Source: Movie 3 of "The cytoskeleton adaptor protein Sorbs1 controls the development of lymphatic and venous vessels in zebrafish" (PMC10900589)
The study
The authors use zebrafish carrying a 14-base-pair deletion in sorbs1, which encodes a cytoskeleton adaptor protein, together with cultured human endothelial cells, to ask what this protein does in blood and lymphatic vessel development.

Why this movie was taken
It is one of the time-lapses of trunk vessels during the period of venous secondary sprouting, when cells can leave the posterior cardinal vein (the main trunk vein) and move dorsally among the existing intersegmental vessels. This embryo is a homozygous sorbs1 mutant; a control and another mutant are in separate movies. Tg(fli1a:eGFP)y1 labels lymphatic, arterial and venous endothelial cells with GFP, shown here as dark on a light background. Single panel: confocal stacks with 3 µm steps, shown as projections, centred on the end of the yolk extension, one every 20 min. Embryos were mounted at about 30 h post-fertilization, at 28 °C, and filmed for up to 20 h. No clock, labels or scale bar in the frames seen.

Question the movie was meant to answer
How do the venous endothelial cells and neighbouring trunk vessels behave over time in an embryo lacking normal sorbs1?

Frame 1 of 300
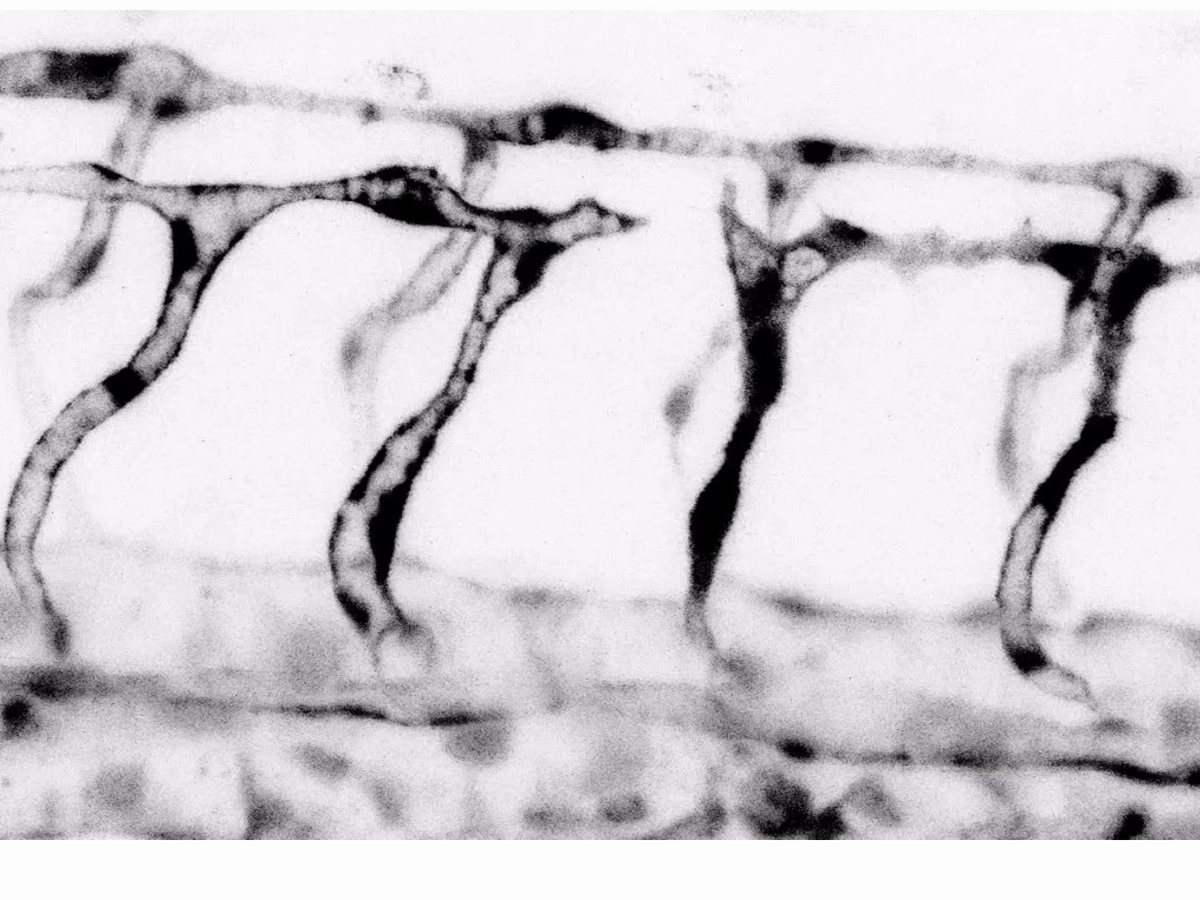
In this zebrafish trunk, fli1a:eGFP labels all the endothelium. The dorsal aorta and, beneath it, the posterior cardinal vein run along the bottom of the field. Intersegmental vessels climb from the aorta between the somites and branch at the top to form the paired dorsal longitudinal anastomotic vessels. In wild-type embryos, Vegfc–Flt4 signalling then drives secondary sprouts out of the vein. Some join intersegmental vessels and turn them into veins, while others stop at the horizontal myoseptum as parachordal cells, the source of trunk lymphatics. Sorbs1 is an adaptor linking adhesions to actin, so the movie asks how these cells leave, migrate and connect without its normal function.

At the start, primary sprouting is nearly complete. Four sharper, near-side intersegmental vessels span the trunk, with fainter contralateral partners behind. The far dorsal vessel looks continuous, but the near one is still open between the second and third segments, where a pointed tip cell faces a spiky protrusion from its neighbour. Pale cores bounded by GFP-rich walls suggest lumens in the first and second vessels and the base of the fourth; the third is mostly solid and probably not yet open. I see no clear secondary sprout and no parachordal cells at the midline, so the venous step seems still to come.

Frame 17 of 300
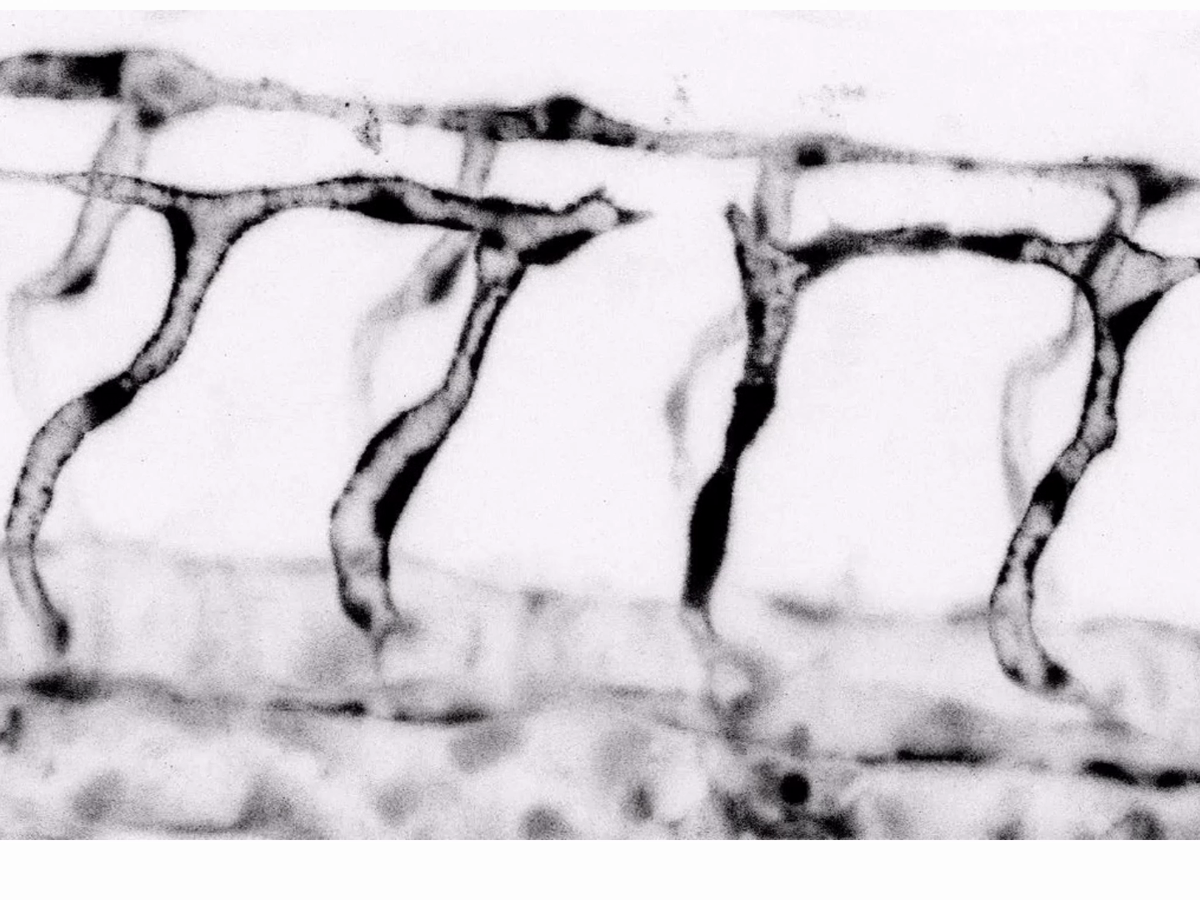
Lumens are spreading through the near-side network. The fourth intersegmental vessel, solid in its upper half before, now has a pale core between GFP-rich walls, and the dorsal vessel joining the first and second is more clearly hollow. The second narrowed at its top while its tip cell became compact and dense, then both reopened, so this young lumen is still unstable. In other zebrafish work, aortic pressure expands such lumens while endothelial actomyosin resists, which probably explains the reversal. The third vessel has lightened near its top but its lower half stays solid, so blood probably cannot yet enter from the aorta.

Endothelial cells have also thickened the thin dorsal bridge between the third and fourth vessels. The gap between the second and third persists: both facing cells keep protrusions but make no net advance. I still see no definite secondary sprout or parachordal cell, so nothing here yet tests sorbs1's role in venous emergence.

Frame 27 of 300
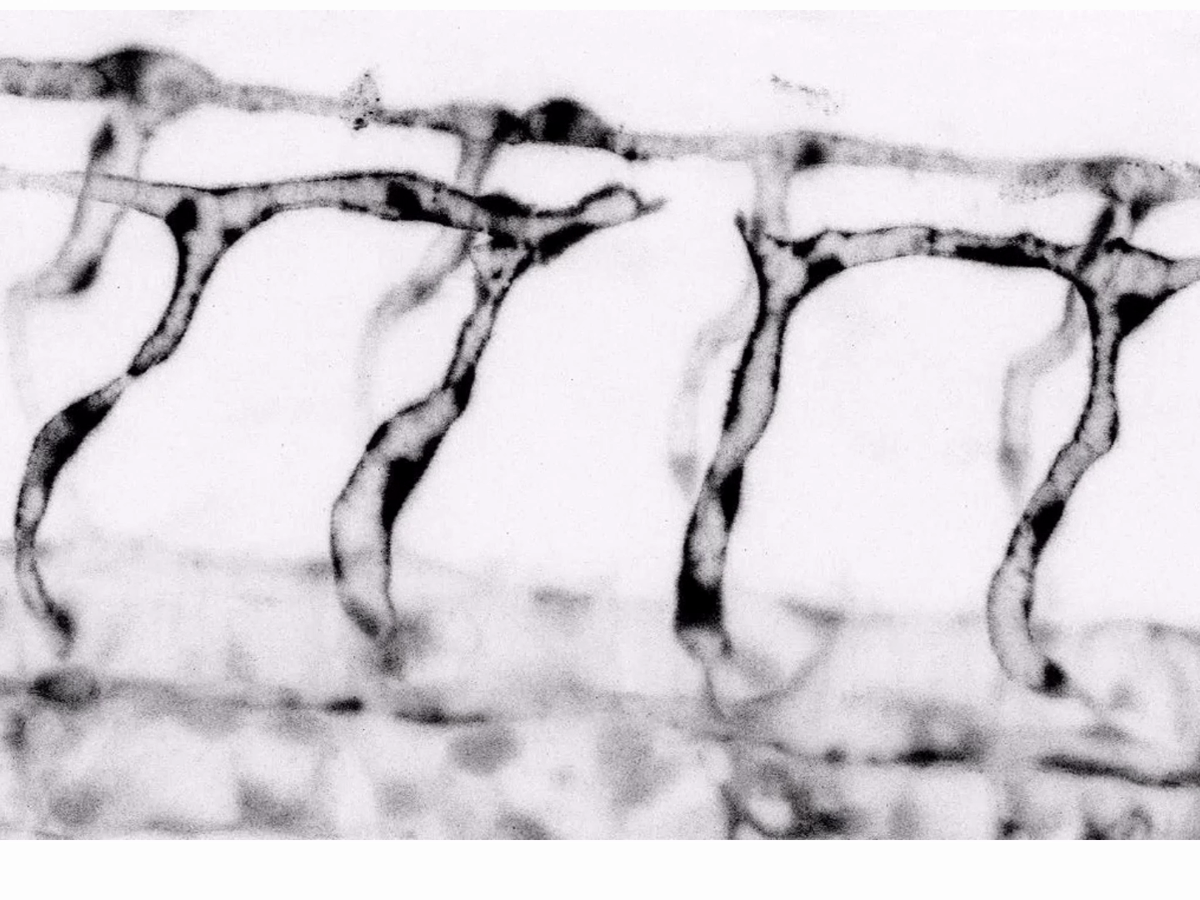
The third intersegmental vessel and its dorsal bridge to the fourth have opened into a nearly continuous hollow tube. Both stayed largely solid well into this interval, then quickly gained pale cores. The GFP-dense cell bodies that had filled them now lie along the wall, as expected if a growing lumen pushes them aside.

A dense plug remains near the third vessel's base, but a small pale pocket appears beneath it, on the aortic side. Lumen may therefore have grown from both ends: down from the already hollow fourth vessel through the bridge, and up from the aortic root. In other zebrafish vessels, blood pressure drives apical membrane forward this way, although local lumens that fused would look similar. Flow itself is not visible here.

The first vessel goes the other way: it pinches at mid-height and its lower half narrows around a dense cell, again showing that young lumens can partly collapse. The second and third vessels still have not joined dorsally. A faint curved process beside the third vessel's base could be venous or contralateral, so I cannot call it a secondary sprout.

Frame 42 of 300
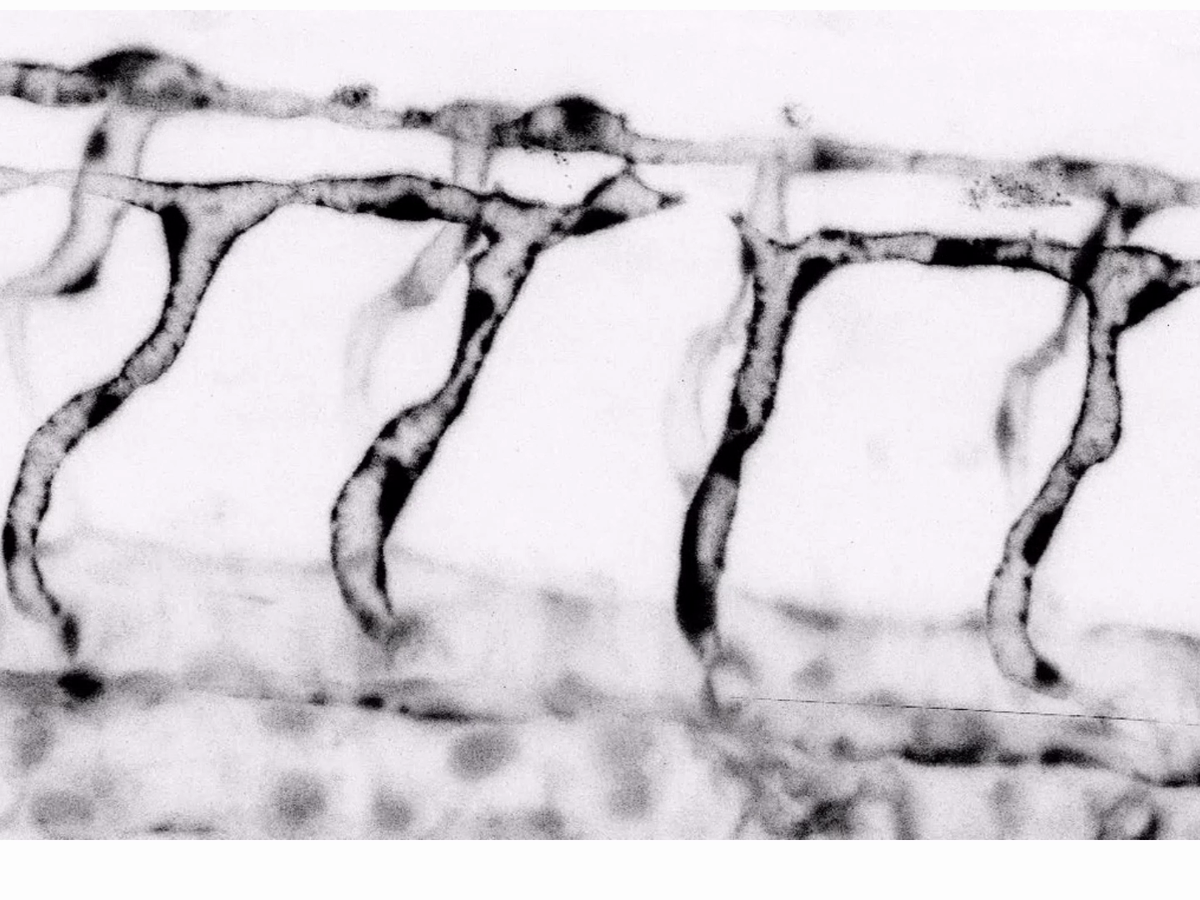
Endothelial cells are still reshaping the young lumens in both directions. The first intersegmental vessel loses its mid-height pinch and its lower half refills, with the cell that narrowed it now flattened along the wall. The third loses the continuity it had just gained: its lower half closes around dense cell bodies, then reopens below a plug that stays at mid-height. A compact cell also appears to fill the dorsal bridge to the fourth vessel. In the fourth itself, a cell briefly spans the whole lumen and then flattens, with no clear division.

Such swings within a few stacks fit cell bodies bulging or sliding into tubes that fluctuating pressure only partly holds open. The third vessel's lower pocket refills while the plug still appears to seal it from above, so this refilling probably did not come through the mid-height waist. Whether sorbs1 loss adds to this needs the control.

The second vessel's tip cell edges forward but still has not joined the third. The faint curved process has largely faded, weakening its case as a secondary sprout.

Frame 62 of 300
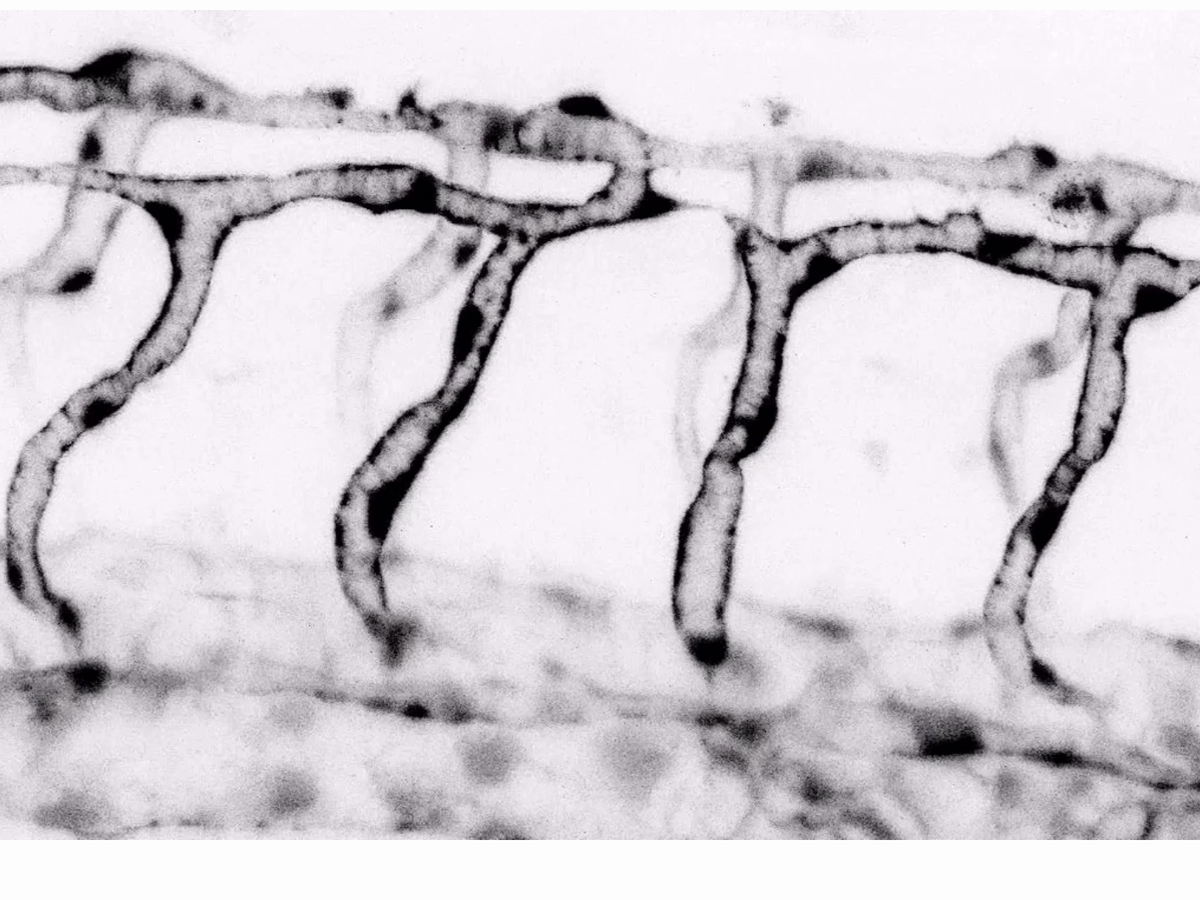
The second vessel's tip has turned toward the far dorsal vessel and apparently joined it, rather than first closing the gap on its own side. A thin contact thickens into a curved, pale-cored tube as the dense tip cell body moves to its outer bend. In other zebrafish embryos, the paired dorsal vessels also interconnect (PMC8977097), so this need not be a mutant defect; overlap in projection could exaggerate the join. From the same cell a fine process now seems to reach the third vessel, probably a first contact without a lumen.

The third vessel's lower lumen inflates within about one 20-min step, pushing cell bodies against the wall. Its mid-height plug becomes a narrow, partly hollow waist only afterwards, and a dense cell still caps the base. Because the lumen swelled while both ends looked sealed, fluid may have entered through openings too fine to resolve, or small lumens may have fused inside it. The dorsal bridge widens as its compact cell flattens aside. The fourth vessel narrows at mid-height.

A GFP-dense cell becomes prominent at the aorta–vein boundary near the fourth vessel, but no dorsal sprout is evident.

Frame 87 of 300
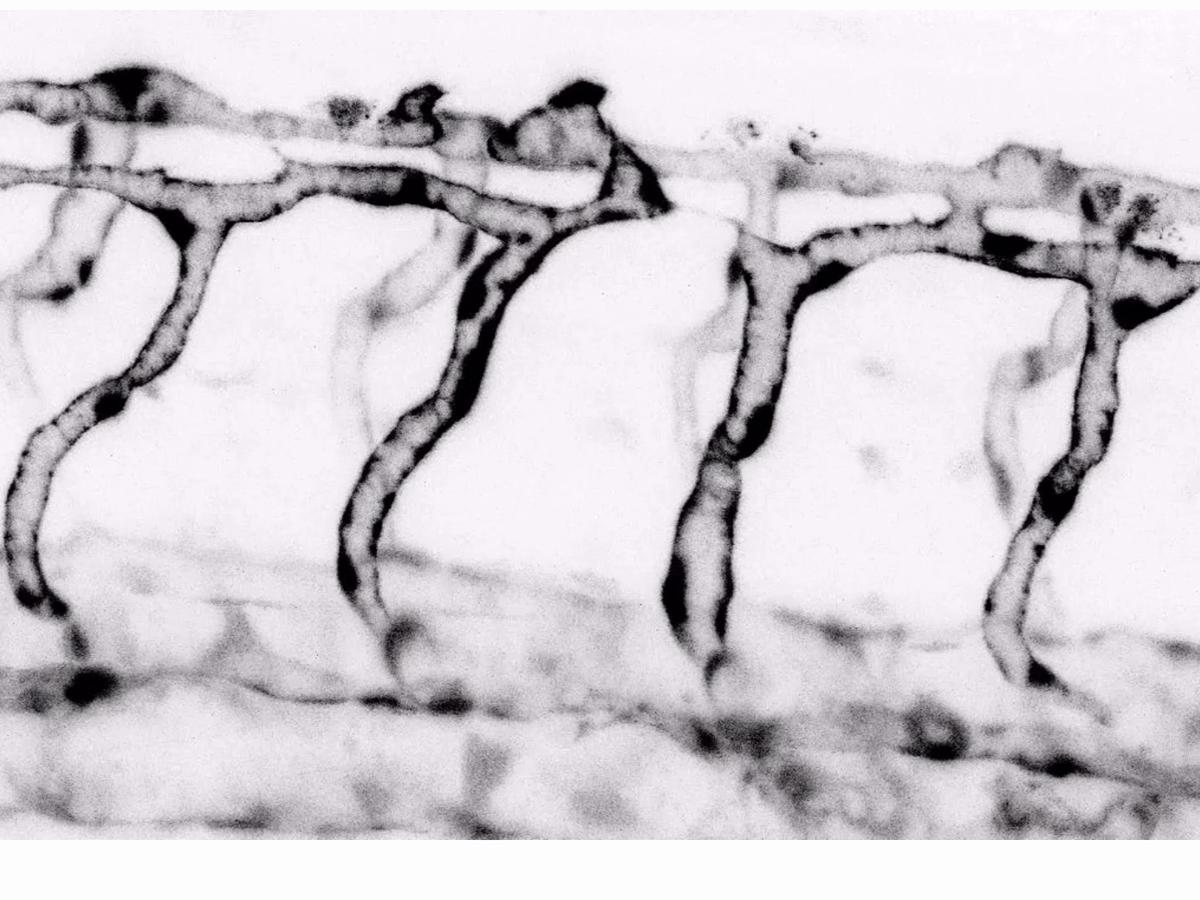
Endothelial cells are now linking the left and right dorsal vessels into a plexus, but these links are not yet stable. The second vessel's cross-connection thins and shortens to a dense stub, then reaches the far vessel again as a broad, GFP-dense wedge. The earlier join was therefore provisional, probably because contractile pull or low pressure collapsed it before its junctions matured. The bridge between the third and fourth vessels pinches, then reopens with a new pale-cored link to the far side. The fine process toward the third vessel stays thin, so it is still a contact without a lumen.

The cell capping the third vessel's base gives way to a pale core, and a dense cell body now lies along the wall just above. That probably opens the vessel to the aorta, although its mid-height waist remains tight. In the second vessel, a dense cell body slides dorsally along the wall, showing that mutant endothelial cells can still move within a tube.

Faint GFP at the aorta–vein boundary shifts, but I cannot trace a definite venous sprout.

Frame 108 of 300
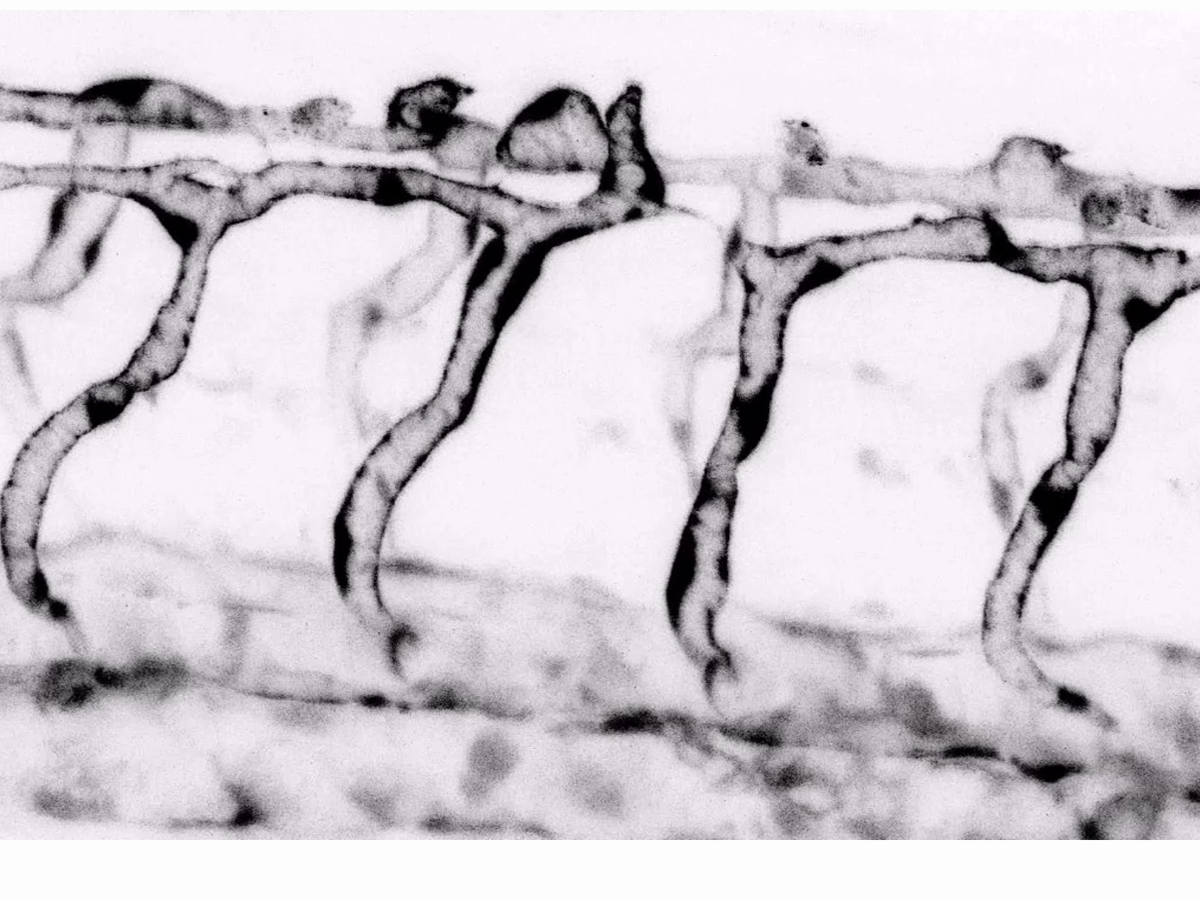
A GFP-dense cell at the aorta–vein boundary, just in front of the fourth vessel, pushes a blunt knob dorsally. It rises by about a quarter of the aortic depth within an hour, then starts to sink back. This is the most sprout-like move so far, but no fine leading process or separate cell body climbs beyond it, and projection cannot tell vein roof from aortic floor. I therefore cannot call it a definite secondary sprout, and no parachordal cell is present.

Both left–right dorsal links fail again. The second vessel's wedge thins into a narrow stalk, then separates from the far vessel, which is left with a rounded, GFP-dense wall. The stalk still points dorsally and holds a small round pale pocket, probably a lumen remnant or vacuole. The bridge between the third and fourth vessels loses its cross-link too, leaving a dense peak. Immature junctions giving way under actomyosin tension would fit, as would loss of overlap in the projection, but sorbs1's part needs the control.

The second vessel's lumen widens as its dense cell bodies continue dorsally and spread along opposite walls. The third vessel's swollen lower lumen narrows late as its tight waist loosens, so its contents may have drained through it. The fine process toward the third vessel still has no lumen.

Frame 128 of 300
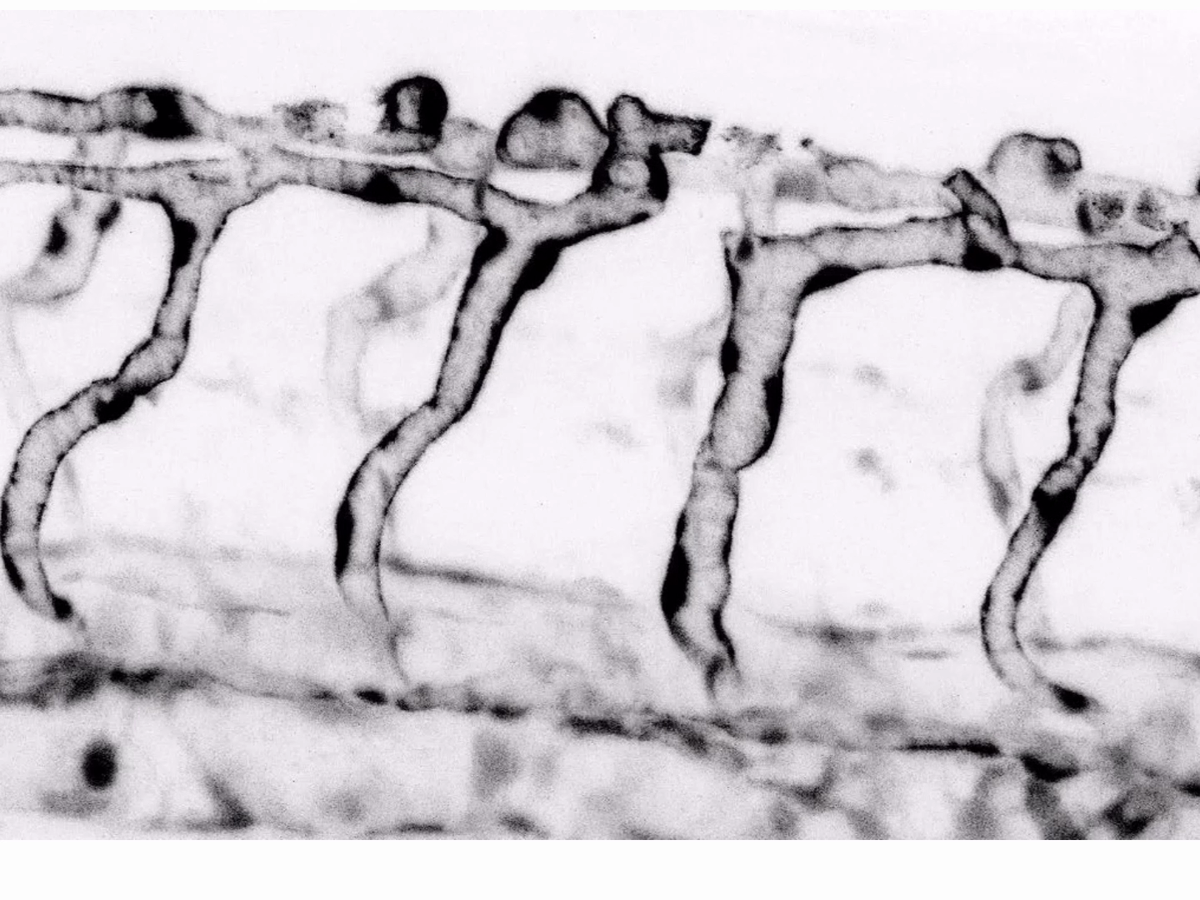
Two lumens in the third intersegmental vessel have met and merged. The tube first pinches shut at mid-height, with the upper lumen ending blindly above a dense cell. Fluid then balloons the lower lumen against a thin, GFP-dense septum, which gives way, leaving dense cell bodies on opposite walls of an open tube. Swelling on both sides suggests pressure from the bridge and the aorta probably forced rearrangement of the cells or their junctions. The fourth vessel narrows above its mid-height cell, perhaps because fluid now has another path.

The second vessel's tip cell redirects its stalk, pushing a blunt, ragged arm along the dorsal roof toward the third vessel. The older fine process between the two is no longer visible, so that contact probably failed. The bridge peak regrows into a partly hollow process toward the far vessel.

The knob in front of the fourth vessel has sunk back into the aorta–vein boundary, so it was at most an aborted sprout. Below the first vessel's root, a GFP-dense cell stretches ventrally from the boundary into the vein, then rounds up in its lumen. That is opposite to the direction of a secondary sprout. It fits a blood-forming cell leaving the aortic floor, which in zebrafish begins around 28 h (PMC11136496), but a circulating or dividing cell would look similar.

